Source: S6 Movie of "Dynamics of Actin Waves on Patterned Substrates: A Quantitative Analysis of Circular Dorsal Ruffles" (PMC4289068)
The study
The authors film circular dorsal ruffles (CDRs), actin-based waves that form and travel on the upper (dorsal) side of cells, in cultured mouse NIH 3T3 fibroblasts of natural shape or forced into disk shapes, and compare their dynamics with models of actin waves.

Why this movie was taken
Most of the study's movies are phase contrast; this one uses fluorescence to see actin itself. It shows a live cell of irregular shape, transfected with pLifeAct–TagGFP2, an actin-binding peptide (grey; brighter means more labelled actin). The line is probably NIH 3T3 X2, which forms CDRs spontaneously in serum-containing medium without added PDGF, but the caption does not state line or medium. Single panel, widefield fluorescence, 37°C. The paper's still from this movie marks the cell edge and the nucleus. 251 frames; the printed clock runs from 0.0 to 12.5 min, so about 3 s per frame. Scale bar 50 µm.

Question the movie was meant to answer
How is actin distributed in and around the CDRs, and how do the CDRs' position, shape and brightness behave over time?

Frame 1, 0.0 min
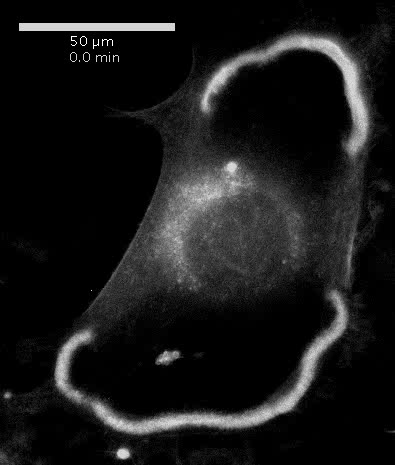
The system is the dorsal cortex of a single fibroblast, probably NIH 3T3 X2, which forms circular dorsal ruffles (CDRs). In CDRs generally, signalling through PI3K and Rac drives Arp2/3-dependent branched actin assembly, raising a membrane ridge that travels because actin polymerises at its front and disassembles behind. LifeAct binds filaments but also diffuses free, so brightness mixes filament density with cell thickness. The movie asks how actin is shared between ridge and surroundings, and how the ridges move, reshape and brighten or fade.

At the start the cell already carries two well-developed ruffles, one on each side of the nucleus. Each is a continuous LifeAct-rich band about 5 µm wide, running near the cell periphery and open toward the nucleus, so neither is a closed ring. The territory each encloses is far darker than the cytoplasm along the concave cell edge, which suggests that actin there is depleted, the cell is thinned, or both; display contrast may exaggerate this. The haze around the nucleus probably reflects thicker cytoplasm and unbound or vesicle-associated probe, since no filaments are resolved there. The compact spots remain unidentified. One frame cannot show whether the ruffles are expanding, stalled or closing.

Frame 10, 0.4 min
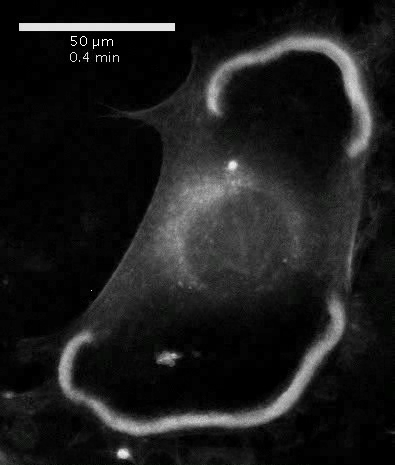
Over these 25 seconds both ruffles largely hold their place, and the clearest remodelling is at their free ends. On the upper ruffle, the end nearest the concave cell edge thickens, loses its ragged inner margin and bends into the enclosed territory. Its tip ends up about 3–4 µm further in, while the adjoining band shifts inward by only about 1 µm. The opposite flank bulges outward about 1 µm, so the ruffle is not simply contracting.

The lower ruffle pulls in slightly on the concave-edge side. Its hooked end near the convex side straightens and the undulations beside it smooth out. Actin is therefore probably assembling on different faces in different stretches, with local curvature or membrane tension perhaps evening out the bends; LifeAct alone cannot separate assembly from the ridge tilting or folding.

The long peripheral stretches barely move, suggesting that they have stalled near the cell margin, although 25 seconds is too short to tell stalling from slow travel. The enclosed territories stay dark.

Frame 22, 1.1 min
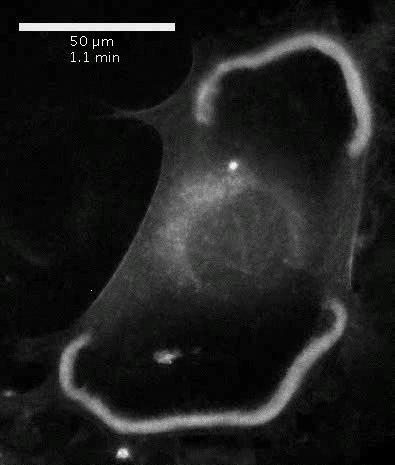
Different stretches of the same ruffle now move in opposite directions, so each ridge is being reshaped locally while the loop keeps its overall position. The upper ruffle's free end reverses its earlier inward bend: it advances 3–4 µm toward the concave cell edge, mostly in the second half of this interval, while its tip lengthens toward the nucleus and becomes more diffuse. The adjoining span shifts about 1 µm inward. Actin at the tip is probably reassembling on its outer face, though tilting of the ridge could contribute.

In the lower ruffle, the oblique stretch on the convex side bows inward by about 2–3 µm and its free end curls back into a hook, while the neighbouring corner stays put and sharpens. This weakens my suggestion that tension or curvature evens out bends. Instead, uneven advance, or pinning at some points, could be making the loop polygonal. The interiors remain dark, with no visible actin recovery behind the ridges.

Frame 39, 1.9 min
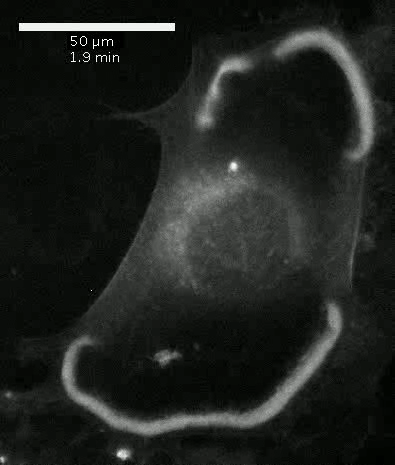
The upper ruffle has broken in two, showing that a ridge can fail locally while neighbouring stretches persist. The break falls on the oblique span between the arm beside the concave edge and the main arch, part of the stretch that had been drifting inward. LifeAct dims there by about 1.5 min, and by 1.9 min a gap of roughly 7 µm remains, with only a faint trace across it. Disassembly has probably overtaken assembly locally, although the ridge flattening could also dim it.

The isolated arm narrows to about half its width in the last 20 seconds and develops sharp, bright spots. This could mean partial disassembly, or a fold tipping upright so that actin is stacked along the line of sight. The arch stays thick, bulges about 1 µm toward the convex side, and curls its far end inward.

In the lower ruffle, the hook straightens again and the sharpened convex-side corner retreats about 2–3 µm, so lasting pinning there is unlikely.

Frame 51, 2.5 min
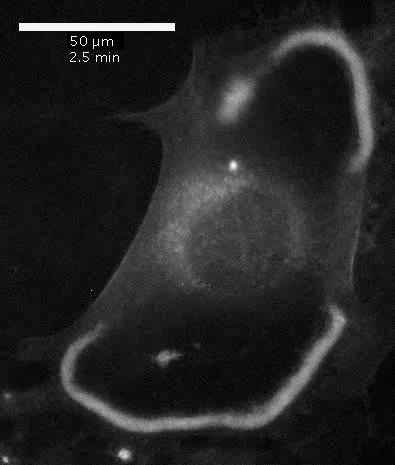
The isolated arm of the broken upper ruffle now collapses into the dark territory, so this piece has switched from stalling to travelling inward. Over about 35 seconds it moves roughly 6–7 µm away from the concave edge. That is about 0.2 µm/s, close to the speed reported for actin clusters in CDR wavefronts (PMC5481797). It loses its bend and shortens from nearly 30 to about 15 µm, becoming a broad, diffuse patch. Its total LifeAct signal, relative to the arch, stays constant within about 10%. Actin is therefore gathered into the patch rather than lost, which weakens partial disassembly as the explanation for the arm's earlier narrowing. The fold is probably tilting or bunching up as it travels. Cytoplasm-level signal fills the ground it vacates, the first hint of recovery in a ridge's wake, though thicker cytoplasm could do the same.

A faint, tapering band now reaches from the arch toward the patch, perhaps residual or renewed actin across the break.

Elsewhere, free ends uncurl: the arch's far tip and the lower ruffle's concave-side end both extend several micrometres toward the nucleus. The lower ridge's peripheral undulation flattens, while its convex-side end sharpens into a bright kink.

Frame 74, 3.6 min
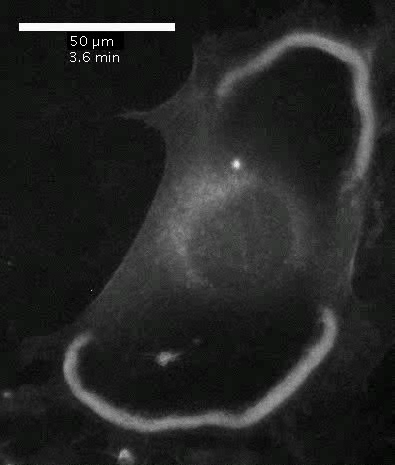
The upper ruffle has healed its break: the isolated patch and the arch rejoin as one LifeAct-rich ridge. The faint bridge fills in by about 2.9 min, so it was probably renewed assembly rather than fading residue. The patch meanwhile dims inside while keeping a brighter rim toward the concave edge, then sharpens by 3.1 min into a narrow band with a hooked end. Its total LifeAct falls by more than half, so much of its actin is lost and the same fold standing up again cannot be the whole story. New actin may be building on the outer border. The collapse I described was therefore not terminal. The hook then shortens, showing that this end still turns over.

The arch's far end extends about 4 µm toward the nucleus and frays, while the span beside its convex-side shoulder moves 2–3 µm inward and leaves a sharper corner.

The lower ruffle's oblique stretch also moves about 2 µm inward, its kink rounds into a hook and its concave-side end shortens. Its peripheral base hardly moves, yet LifeAct there dims to about half over a few micrometres by 2.9 min and refills by about 3.4 min. This is a near-break on a stretch that is not travelling inward, so local failure does not require inward travel.

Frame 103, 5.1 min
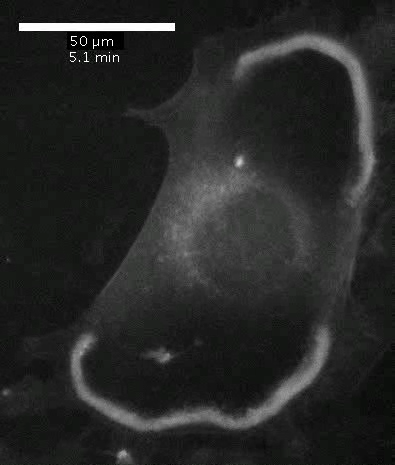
The rejoined part of the upper ruffle is lost again, this time by retreat from its free end rather than by a break, so the healing was temporary. LifeAct dims along the last stretch by about 4.4 min. The end then recedes about 8 µm overall, while the surviving span swings about 2 µm outward and forms a new, short hook. Meanwhile the ruffle's far end extends roughly 7 µm toward the nucleus along the convex side. Disassembly at one end and assembly at the other probably shift the ridge along the margin, although one need not feed the other.

In the lower ruffle, the convex-side end loses its hook and shortens by 5–6 µm. From about 4.6 min the straight oblique stretch bows about 2 µm outward, reversing its earlier inward travel, while the base develops a shallow inward dent. The concave-side arm moves inward about 2 µm. The nucleus shifts by a similar distance the same way and could carry part of this, but the concave cell edge stays put. The arm's thickened tip gains sharp bright spots, like those preceding the upper arm's collapse.

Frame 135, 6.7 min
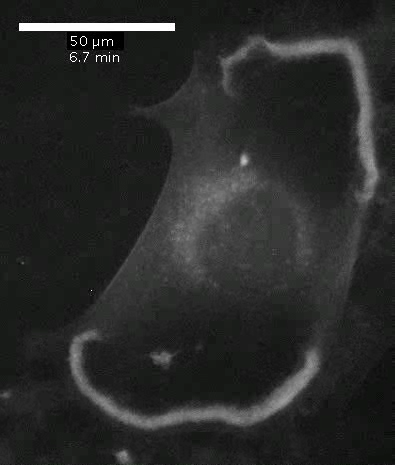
The upper ruffle regrows toward the concave edge, so the retreat I described was also reversible. Its free end is nearly steady until about 6.1 min. Over the last 35 seconds the adjoining stretch moves outward about 4 µm, thins to roughly half the ridge's width and becomes jagged, with a narrow hook at its tip. This probably reflects new, low assembly on the outer face, although stretching or an upright tilt of the existing fold could also narrow it.

Meanwhile the arch's crown sinks 2–3 µm inward as its convex-side shoulder pushes outward, squaring the curve into a corner. Neighbouring stretches thus again travel in opposite directions. The end near the nucleus frays, then re-forms a short hook.

In the lower ruffle, the convex-side end recedes about 8 µm, probably through net disassembly. The bright-spotted concave-side tip splays inward as a fan by about 5.4 min, then slims into a hook by 5.8 min. Its total LifeAct falls by about a third, so actin is lost there. This looks like a small version of the upper arm's collapse and rebuilding, again after bright spots. The base dent shallows by about 6.2 min and then returns, and both interiors stay dark.

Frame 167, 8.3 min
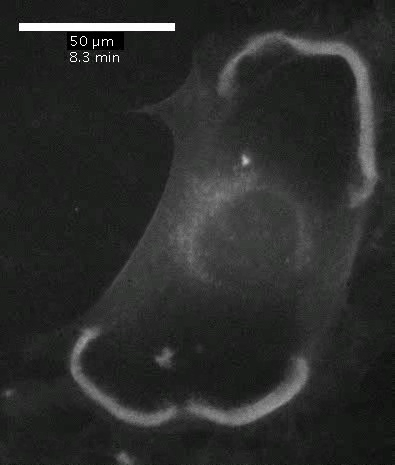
The lower ruffle, continuous until now, breaks at the base, where the shallow dent sharpens into an inward-pointing cusp. The ridge thins there by about 7.7 min, and by 8.3 min a dim gap of roughly 3 µm separates two lobes. The upper ruffle also broke along an inward-drifting stretch, so such stretches may be prone to local failure, although this base nearly failed at 2.9 min without drifting inward. Disassembly has probably outrun assembly at the cusp, although a sharply bent fold flattening there could dim LifeAct too.

The upper ruffle's narrow arm near the concave edge first straightens and brightens, then loses much of its hook by 7.7 min. It then re-forms as a smooth, thicker curve bowed outward, which favours renewed assembly over mere stretching. Its convex-side corner retreats about 3–4 µm and rounds off, so that squaring was transient too. The end near the nucleus broadens and frays before slimming into another hook.

The lower ruffle's concave-side hook opens, while its convex-side end recedes about 5 µm and curls.

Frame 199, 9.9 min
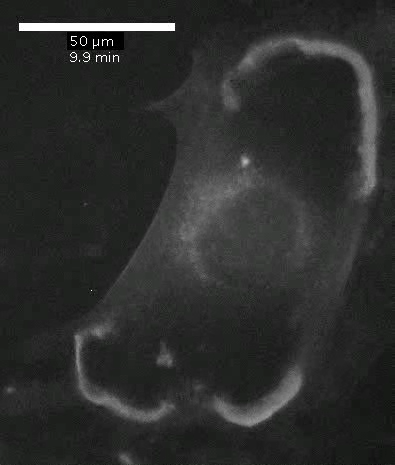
The lower ruffle's break widens into a gap that persists through this interval, with one new end unstable and the other holding. The gap grows from about 3 to at least 11 µm, fastest in the first minute, almost entirely because the convex-side piece recedes. Disassembly has probably won at that end, and sustained loss makes simple flattening of a fold less likely. Faint, speckled LifeAct signal appears in the gap by 9.9 min, possibly early recovery.

The opposite lobe's outer arm straightens and thins to a narrow line, about half its former width, from about 8.8 min. Its tip dims, bends at a sharp corner, then regains bright spots. The fold there may be tilting upright, or losing actin.

The upper ruffle's span toward the concave edge drifts inward roughly 4 µm. It thins and dims beside a kink by 9.3 min, partly refills, then dims again nearer the tip, leaving an almost detached patch. This is another near-break on an inward-drifting stretch. The long convex-side arm holds its place, although its nuclear end loses its hook.

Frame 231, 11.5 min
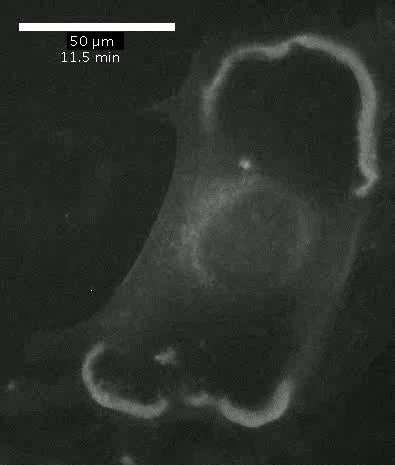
The lower ruffle's concave-side lobe collapses inward and rebuilds within about 90 seconds. Its narrow arm gathers a bright, compact tip by 10.5 min, then splays into a broad, spotted patch by 10.7 min. A rim sharpens along the outer border while inward spurs fade, leaving a smooth, thicker arc about 2–4 µm further in, with its tip drawn back about 6 µm. The upper arm followed a similar sequence, so a thin, bright-spotted fold may indeed precede collapse. The lobe's total LifeAct signal stays nearly constant throughout. The fold has probably toppled inward and stood up again, although new assembly on its outer face could also have balanced losses from the spurs.

The basal gap begins to refill: signal builds from the convex-side piece into a short segment, narrowing the gap to roughly 6 µm. That favours renewed assembly there.

In the upper ruffle, the near-detached patch rejoins by 10.5 min and advances about 7 µm toward the concave edge. Meanwhile the neighbouring crown dents inward about 3 µm, and the nuclear end re-forms a sharp hook.

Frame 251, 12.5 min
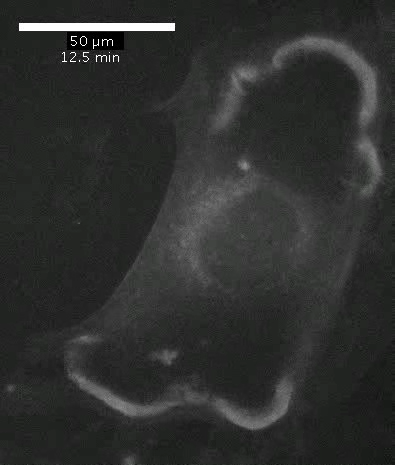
The splay-and-rebuild sequence recurs at the upper ruffle's nuclear end, now within about 30 seconds. A thin, bright hook merges into the band by 12.0 min. The end spreads inward as a patch nearly twice the band's width by 12.1–12.2 min, and then the patch's inner part fades as a rim sharpens along its outer border. Its total LifeAct falls by about 30%, so some actin is lost rather than merely re-erected. The fold has probably toppled inward, with new actin or part of the same fold forming the rim. The band was at full width just before this collapse, although the hook beyond it was thin, so a thin fold may not be required. A narrow waist remains beside the rebuilt end.

Toward the concave edge, the arm does thin by 12.2 min, then moves inward about 5–7 µm and turns diffuse and kinked. The neighbouring crown sinks similarly and dims to about half, another near-break on an inward-drifting stretch.

The lower ruffle's basal break is bridged again by 12.5 min, though only at about half the ridge's brightness. Its concave-side arm pushes outward about 5 µm into a corner. Between tip and corner the ridge nearly doubles in width and dims to about a third, a near-break on an outward-moving stretch. At the movie's end both ruffles remain open and peripheral around dark interiors.

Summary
Two open circular dorsal ruffles flank the nucleus throughout, each a LifeAct-rich ridge around a territory poor in signal. In other cells, Rac and Arp2/3 drive such ridges; this movie shows only labelled actin.

Much of each ridge stays near the cell margin while short stretches advance, retreat, thin and rebuild. The upper ruffle breaks by 1.9 min, its isolated arm collapses inward by 2.5 min, the pieces rejoin by 3.6 min, and the rejoined end is lost again by 5.1 min. It regrows by 6.7 min and has nearly broken again at 12.5 min. The lower ruffle nearly breaks at its base at 2.9 min and recovers. It dents there by 5.1 min, breaks by 8.3 min and is faintly bridged again by 12.5 min.

Comparing early and late frames shows a net drift. The lower ruffle's convex-side end recedes about 30 µm, while the upper ruffle's nuclear end extends about 15 µm by 5.1 min and then largely holds. Local assembly and disassembly probably produce both the reversals and the drift.

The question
The movie answers the question partly. Distribution is clear: labelled actin concentrates in ridges about 5 µm wide, and the enclosed territory is darker than the remaining cytoplasm (0.0, 5.1 and 8.3 min). Thin cytoplasm could contribute here, but fixed cells imaged in three dimensions lack stress fibres and cortical actin inside CDRs (PMC5481797), which favours real depletion.

Position and shape are also clear: the ruffles neither close nor travel as whole rings, but bend, break and heal locally (1.9, 8.3 and 12.5 min). Pinned CDRs at the cell boundary, moving back and forth and outliving ordinary ones, have been reported in this cell type (PMC5481797), and these ruffles may be such a case. Absolute brightness is least certain. Ridges and perinuclear signal fade together while the displayed background rises, so bleaching and display scaling both probably contribute. Only brightness relative to neighbouring ridge is usable.

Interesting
Some breaks and near-breaks fall on inward-drifting stretches (1.9, 8.3 and 9.9 min), and the lower base moves about 8 µm inward at its cusp. However, the base nearly broke at 2.9 min while holding its place, and the lower concave-side arm dimmed to about a third at 12.5 min while moving outward. Inward travel is therefore not required for failure, and any link is weak. Imaging Rac activity or PIP3 with LifeAct over many ruffles would test what is.

Bright patches splay inward, then regain a sharp outer rim (2.1–3.1, 5.1–5.8, 10.5–11.5 and 12.0–12.5 min). As the upper arm collapses, total LifeAct is conserved, as expected if a fold topples or bunches. As the rim sharpens, total signal falls by about 30–60% in three cases but hardly in the lower lobe at 10.5–11.5 min. So net actin loss usually accompanies rebuilding, while the mechanism stays uncertain. Inward waves shed from a pinned front, predicted by one model (PMC5481797), are another possibility. Fast three-dimensional imaging with photoactivatable actin would distinguish these.

Where the lower ruffle's convex-side end recedes, cytoplasm-level signal fills the vacated ground, so a free end may mark the boundary between two cortical states. Bistable actin states inside and outside CDRs have been proposed (PMC5481797), but this movie alone does not show them. A cytosolic volume marker alongside LifeAct would separate actin recovery from thickening, and local Arp2/3 inhibition could test whether assembly holds the boundary.

